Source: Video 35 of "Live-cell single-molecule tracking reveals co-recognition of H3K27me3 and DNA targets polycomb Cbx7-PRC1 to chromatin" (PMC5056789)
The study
The authors track single molecules of Polycomb Cbx proteins in living mouse embryonic stem cells, in different genetic backgrounds and with mutated proteins, to ask how these proteins are targeted to chromatin.

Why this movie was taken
It belongs to the 'fractional studies', in which single-molecule tracks are sorted by diffusion coefficient. Wild-type (PGK12.1) mouse ES cells stably express, at basal level without doxycycline, HaloTag-Cbx7 ATLm, a Cbx7 in which the basic amino acids of the AT-hook-like (ATL) motif, next to the chromodomain, are replaced by alanine or glycine. HaloTag is labelled with the dye Janelia Fluor 549 (shown in green); spots are individual labelled molecules. Single panel, inclined (HILO) illumination, 2D projection of 3D motion. Exposures of 30 ms without interval; the printed clock runs from 0 to 14970 ms (500 frames). Scale bar 2 µm. No nuclear outline or chromatin marker is shown. The dye can photobleach during imaging.

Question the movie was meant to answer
How do individual molecules of this Cbx7 mutant move in the living cell, and what share of them is stationary or mobile?

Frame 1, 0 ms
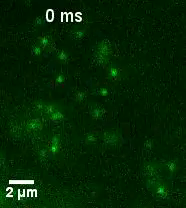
Cbx7 is a chromatin-reading subunit of the Polycomb repressive complex PRC1. From other work, its chromodomain recognises H3K27me3, the mark laid down by PRC2, its C-terminal Cbox joins it to Ring1b and the rest of PRC1, and the basic ATL motif beside the chromodomain is thought to grip DNA. A Cbx7 molecule alternates between diffusing through the nucleus and pausing on chromatin. This mutant has lost the ATL charges, so the movie asks how much holding power remains when the chromodomain and Cbox are intact. Leaky expression keeps labelled molecules sparse enough to follow singly.

In this first 30 ms exposure, roughly twenty labelled molecules or small overlapping groups are visible. Most lie within a region about 8 by 11 µm, plausibly one ES cell nucleus, and a few sit apart, perhaps in a neighbour. Some form compact spots, as expected of molecules that barely moved during the exposure and may be chromatin-bound. Others are broad, dim patches, consistent with molecules that diffused several hundred nanometres while being imaged, although molecules out of focus would also look blurred. The mutant therefore probably occupies mixed mobility states, but one frame cannot show binding; that requires spots to persist in place over successive frames.

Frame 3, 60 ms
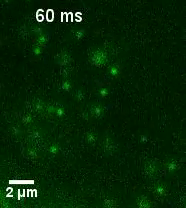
The Cbx7 mutant now separates into molecules that hold position and molecules that move freely. About ten compact spots, including two bright ones in the upper half of the presumed nucleus, stay within about 0.1 µm for 60 ms. A free protein of this size would usually diffuse much farther, so these are probably held on chromatin. Losing the ATL charges therefore does not seem to abolish retention, which the chromodomain or the Cbox link to PRC1 could support. Sixty milliseconds cannot distinguish stable binding from a brief pause.

One spot apparently jumps about 0.6 µm in each 30 ms step, implying a few µm²/s if it is one molecule. Another holds for 30 ms, then gives way to a dim haze, consistent with release or a shift out of focus. The crowded group low in the nucleus also disperses and rearranges. The large upper patch stays broad but nearby, so defocus or overlapping molecules may explain it better than fast diffusion.

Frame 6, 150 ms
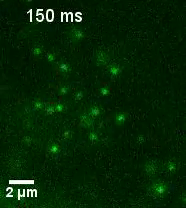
The Cbx7 mutant continues to hold chromatin-like positions: at least eight of the earlier compact spots remain within about 0.1-0.2 µm for another 90 ms. These molecules have now stayed put for 150 ms, which strengthens the case for binding but does not yet measure residence time.

The free jumper seen earlier now slows. After steps of about 0.65-0.7 µm, it moves about 0.3 µm by 90 ms and then only 0.1-0.2 µm per 30 ms, a fall from a few µm²/s to a few tenths. It may have met chromatin or joined a larger PRC1 complex, although a few short steps can also occur by chance. A second molecule in the middle of the presumed nucleus creeps about 0.4 µm in total, again more than the anchored spots, perhaps reflecting repeated brief contacts.

Exchange continues around them. One compact spot near the upper edge disappears by 90 ms, through release, defocus or bleaching. By 150 ms, several sharp spots appear where there was only haze or nothing at 120 ms, probably diffusing molecules entering focus and slowing; whether they bind needs later frames. The broad upper patch dims abruptly by 90 ms without travelling, consistent with out-of-focus molecules bleaching or shifting in depth.

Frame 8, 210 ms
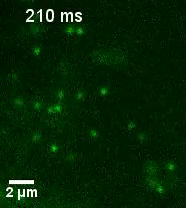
The mutant's stationary and mobile pools now separate more clearly. About ten molecules, including a bright one in the upper half of the presumed nucleus, remain within about 0.1-0.2 µm for another 60 ms. Those among the earlier anchored set have held for some 210 ms, which favours chromatin binding over chance slow steps.

Other molecules keep exchanging. Several sharp spots present at 150 ms are gone or replaced by faint haze by 180 ms, suggesting only fleeting pauses. A bright molecule at the nucleus's lateral side dims and shifts about 0.3 µm, then about 0.8 µm in the next 30 ms. If it is one molecule, it probably let go and began diffusing at a few µm²/s. Another bright, immobile spot vanishes between 180 and 210 ms without travelling, so bleaching and fast release are both possible.

Near the upper edge, one blurred patch resolves into two compact spots, suggesting overlapping molecules rather than a single diffusing one.

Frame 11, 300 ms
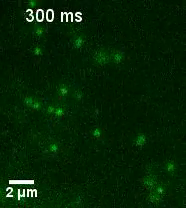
The Cbx7 mutant keeps a held pool while other molecules wander: about six or seven spots stay within roughly 0.1-0.2 µm over this further 90 ms. This strengthens the case that binding survives without the ATL charges, although the held fraction still cannot be read off by eye.

The pair near the upper edge shows how brief retention can be. Both hold until 240 ms, then by 270 ms one has apparently moved 0.6-0.8 µm while its partner fades. The broad patch beside them resolves into a haze that stays put, probably a slow molecule out of focus, and a sharper molecule that shifts about 1 µm in 30 ms, then only about 0.3 µm.

At the lateral side, two molecules converge from about 1.2 µm apart into one brighter spot; chance overlap in projection is as likely as association. The bright mid-nuclear molecule dims in place by 240 ms and vanishes by 270 ms, more like bleaching or a depth shift than lateral escape.

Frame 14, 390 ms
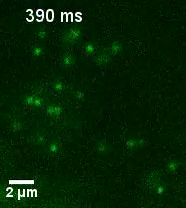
The Cbx7 mutant keeps switching between pausing and moving, while its held pool persists: roughly eight spots, some in close pairs, stay within about 0.1-0.2 µm for another 90 ms. The sharpest include one low in the presumed nucleus and one inside the crowded group at its lower side, where neighbouring hazes shift and fade around it.

A compact mid-nuclear molecule appears to let go, shifting about 0.9 µm by 330 ms and blurring to a faint haze. In the opposite direction, two sharp spots appear in the upper region at 390 ms, where only broad patches lay nearby at 360 ms. They may be diffusing molecules that have just slowed or entered focus; only persistence would show binding. Another molecule creeps about 0.5 µm in total, mostly in the last step, fitting the intermediate mobility seen earlier.

The brighter lateral spot elongates and then resolves into two about 0.8 µm apart, so its convergence was more likely passing overlap than lasting association.

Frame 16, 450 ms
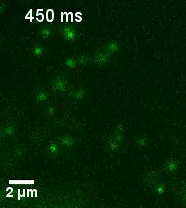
The Cbx7 mutant keeps a small, firmly held pool while several apparently paused molecules let go. About six or seven spots stay within roughly 0.1-0.2 µm over this 60 ms, including the sharp one low in the presumed nucleus, so the ATL-independent anchor continues to hold.

One sharp upper molecule seen at 390 ms is gone by 420 ms, with only a faint haze about 0.8 µm away. If that haze is the same molecule, it was probably just pausing and resumed diffusing at several µm²/s; bleaching is the alternative. A nearby sharp molecule persists but creeps about 0.3 µm, so it is loosely confined at best.

Close neighbours behave independently: of two nearby lateral molecules, one holds while the other shifts about 0.7 µm by 420 ms, and is then hard to follow. A mid-nuclear pair merges, then leaves a single dimmer spot about 0.7 µm away, so my earlier counting of close pairs as held was too generous.

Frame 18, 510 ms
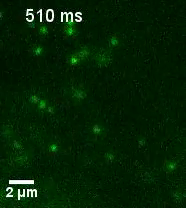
The mutant's held pool thins to about five compact spots that stay within roughly 0.1 µm over this 60 ms. The sharp molecule low in the presumed nucleus and the bright outlying one are among them. Both have kept their places in every exposure since the movie began, now about 510 ms, so some ATL-independent hold lasts at least half a second.

More telling are the molecules between bound and free. A sharp upper molecule creeps about 0.3-0.4 µm, and a mid-nuclear one drifts about 0.6 µm in two steps, both staying compact. These are too slow for freely diffusing protein yet too mobile for a firm anchor, consistent with repeated brief contacts or a large complex.

Pausing and release also continue. Near the upper lateral side, one molecule shifts about 0.5 µm, then holds and sharpens. In the crowded lower group, a streak at 480 ms gives way to a compact spot, probably a molecule slowing. A sharp outlying spot that had held since the start dims in place and vanishes by 510 ms, through bleaching, depth shift or fast release.

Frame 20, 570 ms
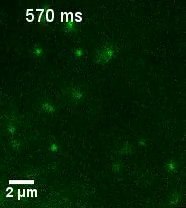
The Cbx7 mutant keeps four clearly held sharp molecules, while those of intermediate mobility prove more mobile than they looked. The sharp molecule low in the presumed nucleus still stays within about 0.1 µm, now for roughly 570 ms. An upper molecule and the bright outlying one have also held since the start, and a second outlying one holds here, so ATL-independent retention is not confined to one site.

The sharp upper creeper apparently moves about 0.3 µm, then 0.5 µm. A neighbour nearer the lateral side moves about 0.4 µm, then 0.5-0.6 µm. Both remain compact, at roughly 1-3 µm²/s if each is one molecule. That weakens my 510 ms suggestion of repeated contacts: they may simply be loosening into free diffusion. The broad patch beside the neighbour barely shifts, so they probably overlap only in projection.

The bright central molecule disappears by 540 ms without a traceable successor, leaving bleaching, release or depth shift open. Three mid-nuclear spots give way to one elongated spot, probably overlapping survivors. Another spot is sharp only at 540 ms, too brief to call binding.

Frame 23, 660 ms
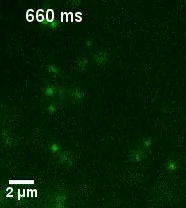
The Cbx7 mutant keeps its most durable contacts while neighbouring molecules loosen. The sharp molecule low in the presumed nucleus and the bright outlying one still stay within about 0.1 µm, both now followed from the first exposure for roughly 660 ms, so anchoring without the ATL charges lasts at least that long here.

The elongated mid-nuclear spot resolves into two molecules: the lower stays put, while the upper moves about 0.5-0.7 µm per step yet remains compact. This supports overlap and shows bound and mobile states side by side.

The held upper molecule persists to 600 ms, then disappears within one exposure at steady brightness. A blurred spot about 1.8 µm away at 660 ms could be that molecule after release, but bleaching plus a newcomer is equally plausible. Nearby, the sharp creeper moves about 0.3, 0.3 and 0.4 µm, near 1 µm²/s, before blurring; it did not speed up steadily towards free diffusion, so repeated contacts or a large complex remain possible.

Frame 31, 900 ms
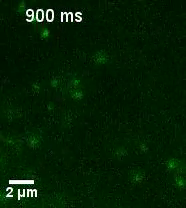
The Cbx7 mutant loses one of its longest contacts while others endure. The sharp molecule low in the presumed nucleus stays within about 0.1 µm from the first exposure to 810 ms, leaves only a trace at 840 ms and is then gone. It neither crept nor faded beforehand, so bleaching, abrupt release or a depth shift could each explain its loss; a dim haze about 2 µm away is not a convincing successor.

The bright outlying molecule, the lower mid-nuclear one and a dimmer neighbour of the latter all hold within about 0.1-0.2 µm throughout these 240 ms. Each has kept its position since the start, about 900 ms. The broad upper patch also barely moves, which favours an out-of-focus held molecule over diffusion.

Mobile molecules pass close by: one reaches the outlying anchor by 870 ms and apparently moves about 1.2 µm by 900 ms, leaving it undisturbed. A mid-nuclear molecule sharp at 780 ms moves about 0.4, 0.5, 0.3 and 0.2 µm in successive exposures. Steps of this spread fit a single mobility near 1 µm²/s, so they do not by themselves show pausing.

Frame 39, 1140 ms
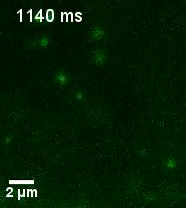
The Cbx7 mutant keeps its most durable contacts while the labelled population around them thins, probably in part through bleaching. The bright outlying molecule again stays within about 0.1 µm, and a compact mid-nuclear one within about 0.2 µm; both have been in place since the first exposure, about 1.1 s. A dim lateral molecule has held for roughly 0.5 s, so retention without the ATL charges is not confined to one site.

The broad upper patch elongates from 990 ms and resolves into two by 1080 ms. One stays at the original position, while the other is about 1.6-1.7 µm away, then 2 µm by 1140 ms. This supports a held, defocused molecule with a mobile one passing or departing.

Another mid-nuclear molecule creeps, fades to haze at 1110 ms, then is sharp again within about 0.2 µm at 1140 ms. That may be depth motion, so brief fading need not mean release. The molecule near the upper edge wobbles 0.3-0.5 µm until 1050 ms, then moves about 0.6 µm, suggesting loosened confinement.

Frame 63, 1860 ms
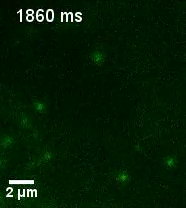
The Cbx7 mutant now shows holds well beyond a second, alongside visitors too brief to call bound. The bright outlying molecule has been present in every exposure, now for almost 1.9 s, with only about 0.2-0.3 µm of slow drift over this stretch and no step in brightness, as expected of one molecule on moving chromatin. The defocused upper patch and the dim lateral spot also keep their positions. Some contacts therefore remain long-lived without the ATL charges, plausibly through the chromodomain, PRC1 or both.

The compact mid-nuclear molecule fades in place at about 1410-1440 ms after holding for 1.4 s, through release, bleaching or a depth shift. Low in the field, a molecule that sharpens from about 1260-1320 ms wanders up to 0.2-0.5 µm between exposures, then travels less, so it is loosely retained. Near the upper edge, another arrives by about 1500 ms, lingers, then fades by 1860 ms.

A bright patch at 1260 ms becomes a compact spot for about 60 ms, shifts about 0.7 µm and fades by 1380 ms, more like a passing pause than binding. Several lateral spots appear together at 1830-1860 ms. Molecules entering focus therefore partly offset the thinning I noted.

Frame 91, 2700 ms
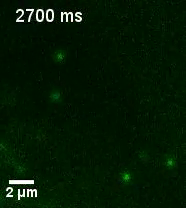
The Cbx7 mutant settles a new molecule onto a chromatin-like site while its longest hold reaches 2.7 s. In the upper region, a sharp molecule at 2070 ms blurs, moves about 1 µm by 2160 ms, and stays as a faint haze near its new place until 2250 ms. It then sharpens at 2280 ms and holds within about 0.2 µm to 2700 ms, at least 420 ms. Read as one molecule, it diffused, settled slightly out of focus and came into focus; capture therefore still seems possible without the ATL charges, although the haze is too faint to exclude a newcomer.

The bright outlying molecule stays within about 0.15 µm, still present in every exposure. Its neighbour low in the field, which I called loosely retained, shifts about 0.3 µm by 2130 ms, then holds within about 0.15 µm, suggesting its confinement tightened. A dimmer molecule between them wanders 0.3-0.6 µm between views, though more than one may pass there.

The defocused upper patch is gone by 2010 ms after keeping its place for almost 2 s, as is the sharpest lateral newcomer; bleaching, release and depth shift remain open. A second upper spot is sharp only at 2700 ms.

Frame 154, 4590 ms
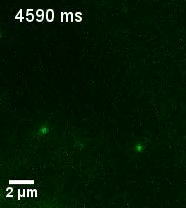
The Cbx7 mutant loses its longest visible contact after about 4.2 s. The bright outlying molecule is present in every exposure from the first to 4230 ms and is gone at 4290 ms, with steady brightness until it ends in a single step. It drifted only about 0.5 µm in all, slow enough to reflect chromatin or cell movement. A one-step end fits bleaching best, but release or a quick depth shift could look the same, so 4.2 s is a minimum for this contact, made without the ATL charges.

The lower neighbour is lost abruptly after 2760 ms, about 1.4-1.5 s after it appeared. The captured upper molecule stays sharp to 2760 ms, about 480 ms in all, then blurs and fades within about 60 ms.

Later contacts are shorter. A molecule toward the other side holds within about 0.1-0.2 µm from 3180 to 3330 ms, then moves about 0.5, 0.3 and 0.5 µm as it blurs, a likely release. Another appears sharp at 4350 ms, with no visible approach, and stays within about 0.1 µm to 4590 ms. A mobile molecule reaches a nearby spot at 4560 ms and has paused there for two exposures.

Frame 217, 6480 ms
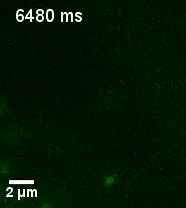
The Cbx7 mutant splits the two newcomers seen at 4590 ms. The sharper one, on the far lateral side, stays within about 0.1 µm in every exposure from 4350 to 5490 ms, about 1.1 s, so new contacts still form seconds into the movie without the ATL charges. Its signal falls by about a third from about 5070 ms, and then to nothing, without any drift, which suits a bound molecule leaving the focal plane, although bleaching or release may have ended it. The other never settles: it moves 0.2-0.75 µm between exposures, even while compact, and is lost by 5010 ms.

Two further molecules are sharp only for about 30-60 ms near the anchored one between 5250 and 5400 ms, and at 5850 ms almost none is in focus. From 6180 ms one molecule crosses the lower field. It is smeared during several exposures and mostly steps 0.5-1.5 µm each 30 ms, several µm²/s, with one near-stop at 6300-6330 ms. The compact spot at 6480 ms lies on this same path, so it is probably a moment in a search rather than a bound molecule. With so few labelled molecules left, this stretch cannot give a bound fraction.

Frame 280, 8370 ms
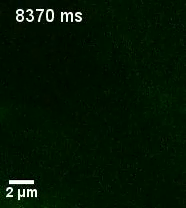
The Cbx7 mutant makes a long, loose stop in a field now nearly emptied of labelled molecules. In the middle of the presumed nucleus, a dim compact spot appears at about 7150 ms and is seen in nearly every exposure until about 8340 ms. It keeps within about 0.2 µm from 7290 to 7740 ms, shifts about 0.3 µm by 7890 ms, holds again, then moves about 0.5 µm at 8190 ms and fades there. A molecule diffusing at even 1 µm²/s would typically stray about 2 µm in that time. It was therefore probably retained for 1.2 s without the ATL charges, on mobile chromatin or by unbinding and rebinding locally, and out of focus enough to look dim.

The compact spot low in the field at 6480 ms did not prove to be bound. It moves about 2 µm within 60 ms, and the sharp spot about 2 µm from its place at 6780 ms is sharp for one exposure only. At 8370 ms no molecule is clearly in focus, most likely because bleaching has depleted the label; the protein itself need not have left chromatin.

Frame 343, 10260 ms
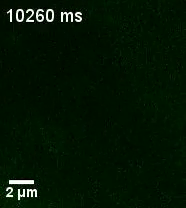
The Cbx7 mutant still makes a lingering contact nine seconds in. In the upper-middle part of the presumed nucleus, a compact spot appears at 8490 ms and is present in every exposure to 9570 ms, straying no more than about 0.3 µm from its mean position, then is gone in one exposure. A molecule diffusing at 1 µm²/s would typically move about 2 µm over that 1.1 s, so it was retained without the ATL charges. It lies only about 0.3 µm from where the earlier loose molecule faded 150 ms before, and is about as dim. It may be that same molecule back in focus or after a dark interval, which would make one contact of roughly 2.4 s; a second molecule at the same locus is the alternative.

Others only pass. A brighter molecule about 3 µm away holds within about 0.1 µm from 9330 to 9390 ms and is gone by 9420 ms, too short to call binding. Between 9720 and 9840 ms another crosses the mid-nucleus, smeared in several exposures as expected of diffusion. Nothing is clearly in focus at 10260 ms, so unbleached molecules remain but are too few to judge the bound share.

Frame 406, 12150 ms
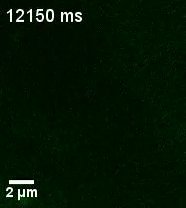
The Cbx7 mutant makes only passing visits here. In the upper-middle part of the presumed nucleus, a molecule is smeared at 10530 ms, bright and compact about 0.4 µm away at 10560 ms, and smeared again about 0.6 µm off by 10590 ms. It shifts nearly 1 µm more by 10620 ms and is gone at 10650 ms. It therefore slowed for one exposure at most and was not held, as expected of a molecule diffusing through the focal plane at a few µm²/s.

The region then shows no molecule until 11820 ms, when a dimmer spot lies about 0.3 µm from the earlier one for a single exposure. Two chance visits by diffusing molecules explain this best, because neither molecule lingered. Repeated sampling of one local cluster of H3K27me3 or PRC1 sites remains possible, but two brief sightings cannot show it.

At 12150 ms no molecule is clearly in focus. Label depletion, probably mostly bleaching, still dominates, so this empty field says nothing about how much Cbx7 remains on chromatin.

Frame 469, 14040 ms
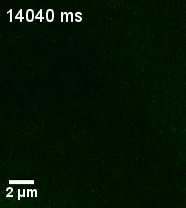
The Cbx7 mutant shows a full search, pause and departure in what appears to be one molecule, easy to follow because the field is nearly empty. In the upper part of the presumed nucleus, it comes into view at 12870 ms, rests for two or three exposures, then wanders mostly 0.3-1 µm per 30 ms, a few µm²/s, until about 13200 ms. From 13260 to 13500 ms it stays within about 0.2 µm and becomes brightest and sharpest, so it was probably held on chromatin for about 240 ms without the ATL charges. It then loosens, moving 0.2-0.5 µm per step, leaves with a step of about 0.75 µm at 13650 ms, and blurs as it diffuses off, last seen sharp at 13830 ms about 2.7 µm from the pause site. Bleaching cannot explain the end of this pause, because the molecule is still seen moving afterwards.

A second molecule low in the nucleus, visible from 13320 to 13650 ms, shifts mostly 0.2-0.6 µm between exposures and rests only for about 30 ms at a time. By 14040 ms none is in focus. The rare late molecules show that some label survives, while depletion leaves the bound share unmeasurable here.

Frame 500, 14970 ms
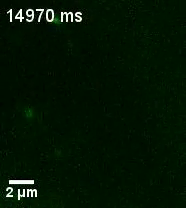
The Cbx7 mutant ends the movie with a lingering molecule beside moving ones. Low in the presumed nucleus, a molecule appears bright and compact at 14070 ms and stays within about 0.1 µm to 14310 ms. At 14340 ms it drops to roughly a sixth of its brightness in one exposure, and a dim spot remains within about 0.25 µm in nearly every later exposure to 14970 ms. If it is one molecule, it was held for about 900 ms without the ATL charges. A bound molecule jumping in depth could dim like this; bleaching of one of two co-located molecules, with the survivor out of focus, also fits.

Near the upper edge, a two-lobed signal at 14670 ms lies about 1.1-1.4 µm away at 14820 ms, then shrinks to one spot nearby. It could be one molecule diffusing at a few µm²/s and smearing during exposure, or two close molecules. A lateral molecule, first a faint blur at 14910 ms, moves about 0.6-0.7 µm by the last frame, so it is not held.

Stationary, loosely confined and mobile molecules thus coexist, but their shares require tracks from many cells.

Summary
Cbx7 searches the nucleus by diffusion and pauses on chromatin. From other work, its chromodomain reads H3K27me3, its Cbox joins it to PRC1, and chromodomain and ATL motif together bind DNA [PMC5621756]. Molecules of this mutant, without the ATL charges, still hold fixed positions. Early on, roughly twenty molecules or small groups were visible; at first about ten sharp ones stayed within 0.1-0.2 µm while others moved 0.6-1 µm per 30 ms. Some crept at intermediate rates, and others appeared to stop or let go. Several molecules kept their places from the first exposure: one upper for 600 ms, one low in the presumed nucleus for about 810 ms, one mid-nuclear for 1.4 s, and a bright outlying one for 4.2 s, seen in every exposure to 4230 ms. The number in view fell to two or three by 3-3.6 s, most likely through bleaching. New contacts still formed late: 4350-5490 ms, about 7150-8340 ms, 8490-9570 ms and 14070-14970 ms. At 12870-13830 ms one molecule wandered, paused for about 240 ms and moved off again. Most other endings could be release, bleaching or a depth shift.

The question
Partly. The movie shows that the mutant mixes near-stationary, slowly moving and fast molecules. The best evidence for holding is positions kept in consecutive exposures, from 0 to 4230 ms and 4350 to 5490 ms. Mobile molecules are clearest at 60-330 ms, 6180-6540 ms and around the pause at 13260-13500 ms.

The stationary share is only roughly visible. In the first 0.9 s, about half of the detected positions belonged to molecules followed for at least 300 ms with small steps. Scored the same way, the companion cell for histone H2A gives about nine tenths and that for wild-type Cbx7 about eight to nine tenths. That direction fits weaker retention without the ATL charges, but it rests on one cell each, the wild-type field is much sparser, and fast or defocused molecules are under-counted. A real share requires diffusion-coefficient fits to many tracks from many cells.

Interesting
1. Some molecules crept at roughly 0.3-1 µm²/s while staying compact (90-150, 510-660 ms). One of them had first moved at a few µm²/s. They may travel within PRC1 or make repeated brief contacts. Moderately sure of the motion, unsure of the cause. Test: remove the Cbox or Ring1b and see whether this class disappears.

2. Contacts lasted from tenths of a second to more than 4 s. There may be two kinds of binding, for example specific H3K27me3 or PRC1 sites and weak sampling; related single-molecule work separates specific from non-specific Cbx7 sites [PMC5970213]. Moderately sure that durations vary; bleaching truncates most of them. Test: stroboscopic imaging with bleaching correction, in cells lacking PRC2 or with a chromodomain mutant.

3. Two retained spots, 7150-8340 and 8490-9570 ms, lay only about 0.3 µm apart across a dark gap of about 150 ms. One molecule may have drifted with chromatin and briefly left focus or blinked, or one locus may have held two molecules in turn. Low confidence. Test: two-colour imaging with a Polycomb-body marker, comparing revisits with randomised positions.

